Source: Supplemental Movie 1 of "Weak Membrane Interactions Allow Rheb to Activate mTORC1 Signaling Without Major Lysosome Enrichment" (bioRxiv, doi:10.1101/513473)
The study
The authors ask where the small GTPase Rheb, an activator of mTORC1 signalling, is located in cultured human and monkey cells, and how its location and its lipid-based membrane attachment relate to its ability to activate mTORC1.

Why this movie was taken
Antibody staining of fixed cells might lose or mask some Rheb, so tagged Rheb was also followed in living cells. Cyan is GFP-tagged Rheb, expressed from a plasmid. Magenta is Alexa Fluor 647 dextran, fed to the cells overnight and then washed out for 1 hour so that it marks lysosomes. The caption does not name the cell type; the text cites the movie alongside COS-7 (monkey kidney) experiments, so COS-7 is likely. No drug treatment is stated. Single merged panel, spinning disk confocal, imaged at room temperature. 15 frames per minute (one every 4 s); the printed clock runs from 0 to 268 s. Scale bar 5 µm.

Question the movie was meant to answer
Where is GFP-Rheb in a living cell, and how does its signal relate to the lysosomes in space and over time?

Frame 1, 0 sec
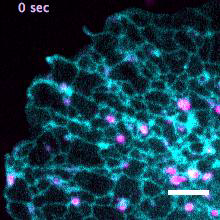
Rheb is a small GTPase that, when GTP-bound, switches on mTORC1. In other work, amino acids bring mTORC1 to the lysosome surface through the Rag GTPases, so Rheb must meet it there, or from a membrane close by. Rheb holds onto membranes through a C-terminal farnesyl lipid. A farnesyl alone usually gives weak, reversible binding [PMC7255682], so Rheb need not be a permanent resident of any one organelle. The experiment asks which membranes carry GFP-Rheb in a living cell, and how they relate to lysosomes over minutes.

At the start, GFP-Rheb mostly follows a polygonal mesh of fine tubules joined at three-way junctions. It reaches the thin cell margin and thickens into denser patches toward what is probably the cell interior, an arrangement typical of endoplasmic reticulum, although no ER marker is present. Signal along the cell's edge could be peripheral ER or plasma membrane.

Dextran fills the lumens of scattered lysosomes, up to about 1.5 µm across. Rheb on their surface should form a rim around the largest, but would blur into a filled spot over the small ones. The largest shows no clear complete rim, yet at most dextran spots the Rheb signal is brighter than just around them. One frame cannot separate ER contact, true lysosomal Rheb and lysosome autofluorescence in the GFP channel, and plasmid expression may also broaden Rheb's distribution.

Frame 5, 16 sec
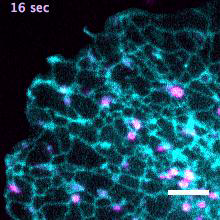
Lysosomes are moving through a Rheb-bearing network that keeps its own pattern, which argues against most visible Rheb being a fixed coat on them. One inner lysosome appears to jump about 2 µm toward the cell margin within 4 s, then nearly stalls. The largest shifts a similar distance over the interval, in steps. Runs and pauses at this speed suggest motor transport along microtubules, though neither is labelled. Two others draw close but stay separate.

The GFP-Rheb mesh remodels too: tubules shift and polygons open or close, while the denser inner patches largely hold their place rather than following departing lysosomes. This strengthens the ER reading. Local Rheb at the lysosomes behaves differently from the patches: where a lysosome newly appears the Rheb signal usually rises within the same 4 s, as at the jumping body's new site, and where one leaves it usually falls. That could be a small lysosomal pool, or ER membrane attached to moving lysosomes. Complete rims are still rare, and side-by-side signals on moving lysosomes could reflect a delay between channels.

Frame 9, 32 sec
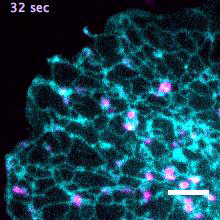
Lysosomes now change neighbours within the Rheb-bearing network without visibly merging. The central pair circles from stacked to side by side and back over 16 s, with two dextran-filled bodies still about 1.5 µm apart at the end, so they are probably tethered or held by crossing tracks rather than fusing. GFP-Rheb fills the space between them and partly wraps the upper one, which could be ER squeezed around both or a little lysosomal Rheb.

Deeper in, a crowded lysosome group loosens abruptly after 24 s, and by 32 s two bodies lie 2–3 µm toward the margin, consistent with motor-driven runs, though tracing each is uncertain. The large upper lysosome shifts about 1.5 µm in the first 8 s, then parks beside a Rheb patch that barely moves. The brightest inner patch also stays put, again favouring ER.

GFP-Rheb also labels a thin protrusion beyond the margin; ER seldom enters such processes, so some plasma-membrane or cytosolic Rheb is likely.

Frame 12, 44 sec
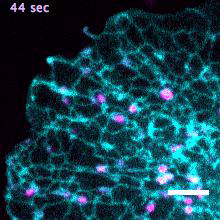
The lysosomes travel in both directions through a Rheb network that largely stays behind. One inner lysosome probably makes a sustained run toward the margin, covering about 6 µm in 12 s and slowing from roughly 0.7 to 0.4 µm/s. It follows the direction of nearby Rheb tubules, as expected if ER and lysosomes share microtubule tracks, and its Rheb overlap is slight in mid-run and stronger later. A lysosome at the margin moves about 1.5 µm inward.

The central pair stays together until 36 s, then the lower body pulls away, leaving them about 2 µm apart. Any tether was therefore temporary, and fusion is unsupported. Most of the Rheb beneath it is lost as it leaves, favouring squeezed ER, though a thin partial rim remains and could be a small lysosomal pool or renewed contact.

The large upper lysosome, described earlier as parked, shifts back and forth by about 1 µm and ends with little adjacent Rheb. The dense inner Rheb ring persists while reshaping.

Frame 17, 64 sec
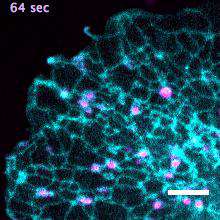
Outward and inward lysosome traffic now meets within the Rheb network. The inner crowd seems to shed two bodies toward the margin. The first covers about 3.3 µm between 52 and 56 s (about 0.8 µm/s) along a straight Rheb tubule, then stalls beside a nearly stationary lysosome without merging; tracing it out of the crowd is uncertain. Farther out, the lower body of the former central pair runs, pauses for 8 s, then moves again, meeting a small lysosome that has come about 3 µm inward and a third that drifted outward. The large upper lysosome goes about 2 µm inward and returns. Such reversals suggest competing dynein and kinesin pulling.

During its pause, the central lysosome carries a Rheb cap on one side. When it leaves, a weaker Rheb patch stays near that site, so part of the cap was probably ER contact. The lysosome itself still overlaps Rheb at its new site, which was Rheb-poor 4 s earlier, so some Rheb, or attached ER, seems to go with it. A bright Rheb patch also forms at the margin without dextran, and the dense inner ring thins into mesh: ER remodelling needs no lysosome alongside.

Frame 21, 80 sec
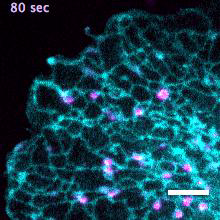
Lysosomes disperse, pass and regroup here, while the Rheb network stays largely behind. The outer cluster of three splits: one lysosome moves about 2 µm toward the margin by 68 s and stops beside a Rheb patch already present before it arrived, one hardly moves, and a faint one goes about 3.5 µm inward, then partly reverses. Their easy separation confirms contact without fusion.

Nearer the lower margin, a lysosome probably runs about 8 µm inward in 16 s (around 0.5 µm/s, as expected of dynein), passing a nearly stationary neighbour at 72 s. They touch there, so an identity swap is possible. Rheb signal over the runner stays somewhat above its surroundings at every step, so it does not run bare. The two lysosomes along the straight Rheb tubule hold about 2 µm apart until 72 s, then close to 1 µm, still distinct.

Beside another inner lysosome, Rheb forms an elongated arc at 72 s that shrinks by 80 s. Such brief, one-sided wrapping favours ER contact over a stable coat, though transient Rheb exchange onto the lysosome remains possible.

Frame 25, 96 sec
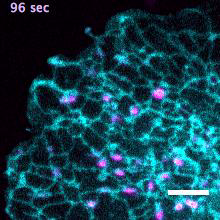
Lysosomes leave Rheb-rich contacts here more clearly than before. In the stacked pair along the straight Rheb tubule, the outer body hardly moves while its neighbour slips about 1.5 µm inward in small steps through 96 s. The Rheb cap beneath that neighbour stays behind without dextran and becomes a small ring. A third lysosome shifts about 2.5 µm outward in two main steps to join them, losing most of the Rheb arc it carried. Below, another moves about 2 µm inward, leaving its flanking Rheb patch in place. Three such departures fit ER contact better than a firmly held lysosomal coat.

Motion differs between neighbours: a lower pair sits together until 92 s, then probably splits within 4 s, one body jumping about 2 µm, as expected of a motor-driven run.

Two other ring-like Rheb structures complicate this picture: one forms beside a faint dextran body around 88 s, and another, deep in the cell and present since the start, has dextran at its centre only just above background at 96 s. They could be ER loops or dextran-poor endolysosomes carrying Rheb, so a minor pool remains possible.

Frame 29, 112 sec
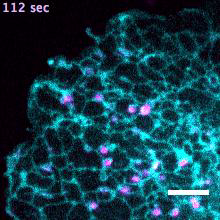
Lysosomes keep converging on Rheb-rich membrane. The large upper lysosome moves about 2.3 µm by 108 s, then stops beside a smaller one, and both stay distinct. Its Rheb overlap rises from 104 s and a straight Rheb tubule comes to lie behind it. The lysosome may have pulled ER along, or run on a shared track, since the tubule aligns with mesh already there.

Deeper in, two lysosomes meet by 108 s at the foot of a Rheb strand that predates them. By 112 s they have dispersed, with one probably moving up the strand, where Rheb was already dense, so its strong overlap need not be a coat. In the former group of three, one body runs about 2.5 µm inward in 8 s while the third goes on outward by about 1.7 µm and stacks above the second. The inward runner overlaps Rheb more at 104 s than at 96 s.

Near the margin, two touching dextran bodies become one spot at 112 s; fusion, overlap or a focus change could explain this.

The deep Rheb ring persists with almost no dextran above background in its centre, and a similar ring sharpens near the margin. They may be ER loops or dextran-poor endolysosomes, so neither shows a lysosomal Rheb pool by itself.

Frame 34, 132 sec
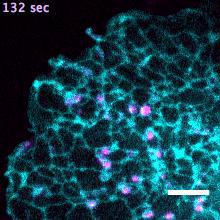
A lysosome carries Rheb signal with it here. A lysosome at the dense inner Rheb patch probably runs about 5 µm toward the margin between 112 and 124 s, accelerating to roughly 0.6 µm/s, then stops abruptly, as expected of motor-driven transport. The patch stays behind, but Rheb over the lysosome stays well above its surroundings mid-run at 120 s. It parks near the end of an existing Rheb strand, at a spot with only background Rheb until it arrives, and a Rheb cup then flanks it through 132 s. Rheb travelling on the lysosome, or ER dragged along by it, explains this better than stopping in dense membrane, although fresh wrapping within 4 s is possible.

A second lysosome appears beside that patch at 120 s with almost no Rheb, then moves about 2 µm outward into Rheb-rich mesh that was already there. Its origin is unclear, but it suggests that a strong Rheb coat is not universal.

The large upper lysosome and its smaller neighbour press together around 116–120 s, then separate again to about 1.6 µm, so this contact did not end in full fusion.

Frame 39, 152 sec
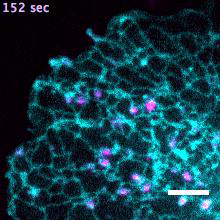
A lysosome separates from its Rheb-rich surroundings here. The body parked with Rheb on several sides reverses after 136 s and probably runs about 6–7 µm back inward, peaking near 0.7 µm/s between 140 and 144 s, then slowing: a reversal that suggests a switch toward dynein. At 140 s, much of the Rheb lies behind it; at 144 s it passes the dense inner Rheb patch with little Rheb of its own, and the patch stays put while reshaping. By 144 s Rheb at the old parking site has also fallen. The cup was therefore not a stable coat; it was probably ER that let go and dispersed. Some Rheb overlap returns as the lysosome slows by 152 s.

A weaker dextran body appears nearby at 136 s and keeps partial Rheb overlap while nearly stationary. Deeper in, two stacked dextran bodies draw together from 136 s and read as one compact, Rheb-rich spot only by 152 s; fusion or overlap in depth could explain it. Such cases leave room for a small endolysosomal Rheb pool, or for prolonged ER contact.

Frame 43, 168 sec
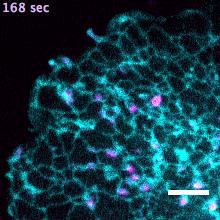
A lysosome pair makes close contact and then splits, again without lasting fusion. The two bodies, about 1.4 µm apart at 152 s, press together at 156 s inside a shared Rheb halo. From 160 s the lower one leaves, covering about 2.5 µm inward by 168 s at roughly 0.2–0.4 µm/s, as expected of motor-driven transport, and comes within about 1.2 µm of another lysosome. At 160 s it carries little Rheb; most of the halo stays by its nearly stationary partner, next to a Rheb patch that persists. The halo was therefore probably ER around both, and Rheb over the traveller from 164 s may be new contact.

Near the margin, another lysosome moves about 1.7 µm outward between 160 and 164 s and stacks against its neighbour in Rheb-rich membrane. The large upper lysosome drifts about 1 µm without a clear Rheb rim.

Rheb also forms a roughly 2 µm ring with weak dextran only at its edge, more like an ER polygon than a lysosomal coat. One deep lysosome, however, keeps strong Rheb overlap while shifting about 1 µm, so a small lysosomal pool remains possible.

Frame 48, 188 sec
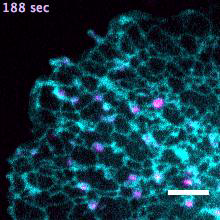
Lysosomes leave Rheb-rich membrane behind in some places and keep Rheb while moving in others. A lysosome resting against a Rheb patch pulls away after 176 s and goes about 2 µm outward by 188 s; the patch stays in place without dextran, as expected of ER contact. The marginal stacked pair also splits, to nearly 2 µm apart, with most Rheb beside the outer body.

The body that left the former pair keeps running inward, about 3.4 µm more by 176 s (around 0.4 µm/s). It has little Rheb at 172 s, then parks at the foot of a Rheb strand and looks Rheb-rich there. That site was dense before it came, so this overlap depends on location. By contrast, another lysosome speeds up to about 0.5 µm/s, probably covers nearly 5 µm outward, and overlaps Rheb above its surroundings throughout, including where it stops, a spot that was Rheb-poor earlier.

The 2 µm Rheb ring opens by 172 s and breaks into patches, supporting a remodelling ER polygon. A lysosome within the deep strand shifts about 1.3 µm with strong Rheb overlap throughout; it may carry Rheb, or drag attached ER.

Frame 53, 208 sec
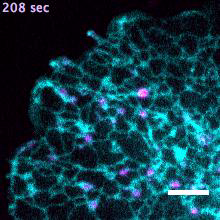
A lysosome with one of the most complete Rheb rims so far runs off, and Rheb signal goes with it. It is probably the deep-strand body. A Rheb ring encloses its dextran at 200 s; by 204 s the dextran and most of the ring have gone, and only a strand alongside remains. A body appears about 2.4 µm toward the margin at 204 s and is another 1.7 µm on by 208 s, at roughly 0.4–0.6 µm/s. It is probably the same lysosome, though neighbours keep this from being certain. Rheb over it is brighter than its surroundings at both places, and the first was Rheb-poor until it arrived. Part of the ring may have been ER that stayed as the strand, but some Rheb either sits on this lysosome or rides on ER attached to it.

At the strand's foot, another Rheb-rich lysosome shifts only about 1 µm outward after 188 s and loses most of its overlap. The large upper lysosome creeps until 200 s, then jumps about 1.5 µm within 4 s, probably motor-driven, and ends on a straight Rheb tubule without a rim.

The brightest inner Rheb patch reshapes in place into a triangle without dextran filling it, as expected of ER. Dextran signal has faded to roughly a quarter of its starting level, probably by bleaching, while Rheb has barely dimmed, so lysosomes now look relatively Rheb-rich.

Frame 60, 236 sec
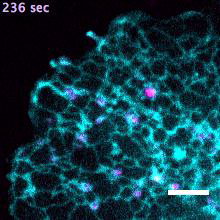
The lysosomes pair up and then travel together, while the Rheb network around them reorganises largely on its own. One body runs about 2 µm inward between 224 and 228 s (roughly 0.5 µm/s, as expected of a motor-driven run) and stops beside another. The two then shift about 1 µm outward together by 236 s, still distinct, which suggests a tether or a shared track rather than fusion.

Rheb overlap again depends partly on place. A lower lysosome shifts outward by 216 s, then reverses nearly 2 µm inward and overlaps strongly once it enters membrane that was Rheb-rich before it came. As a counterexample, a small dextran body drifts about 1.5 µm outward with Rheb throughout, into a spot that held little Rheb 4 s earlier; it may carry a lysosomal pool or keep ER attached.

A deep Rheb strand opens into polygons, including one nearly 2 µm wide with no dextran inside, and the brightest patch rounds up in place: both fit ER remodelling. Near the margin, two dextran bodies press to under 1 µm apart at 236 s, but two peaks remain, so this is close contact rather than proven fusion.

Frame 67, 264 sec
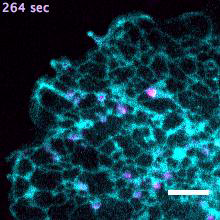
Rheb-rich membrane now comes to a lysosome, rather than the lysosome coming to it. The large upper lysosome barely moves, yet Rheb gathers on its inner side from 244 s, and by 264 s a thick strand overlaps one flank beside a newly widened polygon. Contact can therefore rise through remodelling of what is probably ER.

Elsewhere, lysosomes leave Rheb behind. The Rheb-rich inner body moves about 1 µm by 244 s, losing most overlap; the Rheb stays bright at its old site without dextran through 252 s and fades only from 256 s, as expected of ER. Another body probably leaves a dense deep patch after 248 s and goes about 2 µm inward, while the patch persists; Rheb over that body nevertheless stays above its surroundings until 264 s. The brightest patch also remains, without dextran.

The marginal bodies that pressed together at 236 s separate again to about 1 µm, so they had not fully fused. The travelling pair opens to 1.5 µm, then closes into one elongated spot; fusion or overlap is possible. One small lysosome has Rheb on several sides at 264 s, so a minor lysosomal pool remains possible.

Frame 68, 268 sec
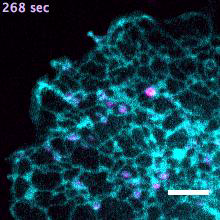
A close lysosome pair separates in this last step, while the large lysosome keeps its Rheb contact. The elongated dextran spot becomes compact, and a new dextran body lies about 1.4 µm outward from where its second member had been, with little Rheb. The pair's combined dextran is unchanged, so the new body most likely split off from it: the pair had overlapped, not fused. The small lysosome with Rheb on several sides stays where it was, dextran slightly dimmer and Rheb still around it. The large upper lysosome barely moves, and Rheb hugging its inner flank stays bright, but about 1 µm from its centre the strand breaks away as a gap opens, so attached membrane can detach while some Rheb remains at the lysosome. The brightest Rheb patch persists without dextran.

Over 268 s, most visible GFP-Rheb behaves like a remodelling ER network, not a lysosomal coat. Yet Rheb signal is also raised at most lysosomes, and usually appears and disappears with them. Without an ER marker or mTORC1 readout, a small or short-lived lysosomal pool and ER attached to moving lysosomes cannot be told apart. Rheb might meet mTORC1 at either, but this movie does not test that.

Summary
Rheb, a small GTPase that activates mTORC1, holds membranes through a farnesyl lipid that usually binds weakly [PMC7255682]. From 0 to 268 s, most visible GFP-Rheb follows a polygonal network that resembles ER, with denser patches deeper in the cell. The network remodels continuously: a 2 µm Rheb ring opens by 172 s, and a deep strand becomes polygons by 236 s.

Lysosomes move through it in runs, pauses and reversals, mostly up to about 0.7 µm/s and once perhaps 0.8 (52–56 s), probably driven by kinesin and dynein. They often pair up (28–44 s, 152–168 s, 228–268 s) and usually separate, so lasting fusion is not established.

Rheb signal is also raised at lysosomes. Across the movie, when a lysosome newly appears somewhere, Rheb there usually rises by about half within 4 s, and when one leaves, Rheb usually falls by about a third; both hold in about four of five cases. Individual cases go both ways. A Rheb cap stays behind at 84 s and a cup is lost at 140–144 s, but Rheb accompanies lysosomes at 116–124 s and 200–208 s. At 244–264 s, Rheb-rich membrane instead comes to a nearly stationary lysosome. Such contacts might bring Rheb near lysosomal mTORC1, but mTORC1 activity was not measured.

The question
The movie answers this partly. Its clearest answer is that most detectable GFP-Rheb lies on an ER-like network, plain at 0, 64, 132 and 268 s, and that the one lysosome large enough to resolve never shows a stable complete rim. Some overlap is passing contact, as the departures at 84 and 140–144 s show.

It does not show that overlap is mostly passing. On average the extra Rheb signal moves with the lysosomes, at about three quarters of its resting strength in bodies that have just moved over 1 µm. A lysosomal pool, ER that stays attached, or lysosome autofluorescence could each do this. Elsewhere, most motile endolysosomes remain on ER tubules [PMC8316374]. Dextran bleed-through is an unlikely cause, because dextran fades to about a fifth while the extra Rheb signal hardly changes. ER identity is inferred from shape; resolution, channel delay, overexpression and dextran fading limit the reading, and a washed-out dextran pulse may miss some lysosomes.

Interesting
1. Rheb signal comes and goes with lysosomes even at places that were Rheb-poor before. Attached ER may ride along, or a weakly bound pool may sit on the lysosome. I am fairly sure of the pattern, but not of the cause. Tracking with an ER marker, repeated after depleting ER–lysosome tethers, and with untransfected and farnesylation-dead controls, would test this.

2. A dense inner Rheb patch persists without dextran filling it while changing shape, and is compact by 268 s. It could be an ER sheet, Golgi membrane, or ER stacked by overexpressed GFP-Rheb. Its persistence is fairly certain; its identity is not. ER and Golgi markers, monomeric GFP, endogenous tagging and correlative electron microscopy could separate these.

3. Rheb labels a thin protrusion beyond the margin throughout, suggesting a plasma-membrane or cytosolic pool outside the ER. The signal is clear; the compartment is uncertain. Plasma-membrane and soluble markers, a farnesylation-dead Rheb and photobleaching recovery would distinguish them.

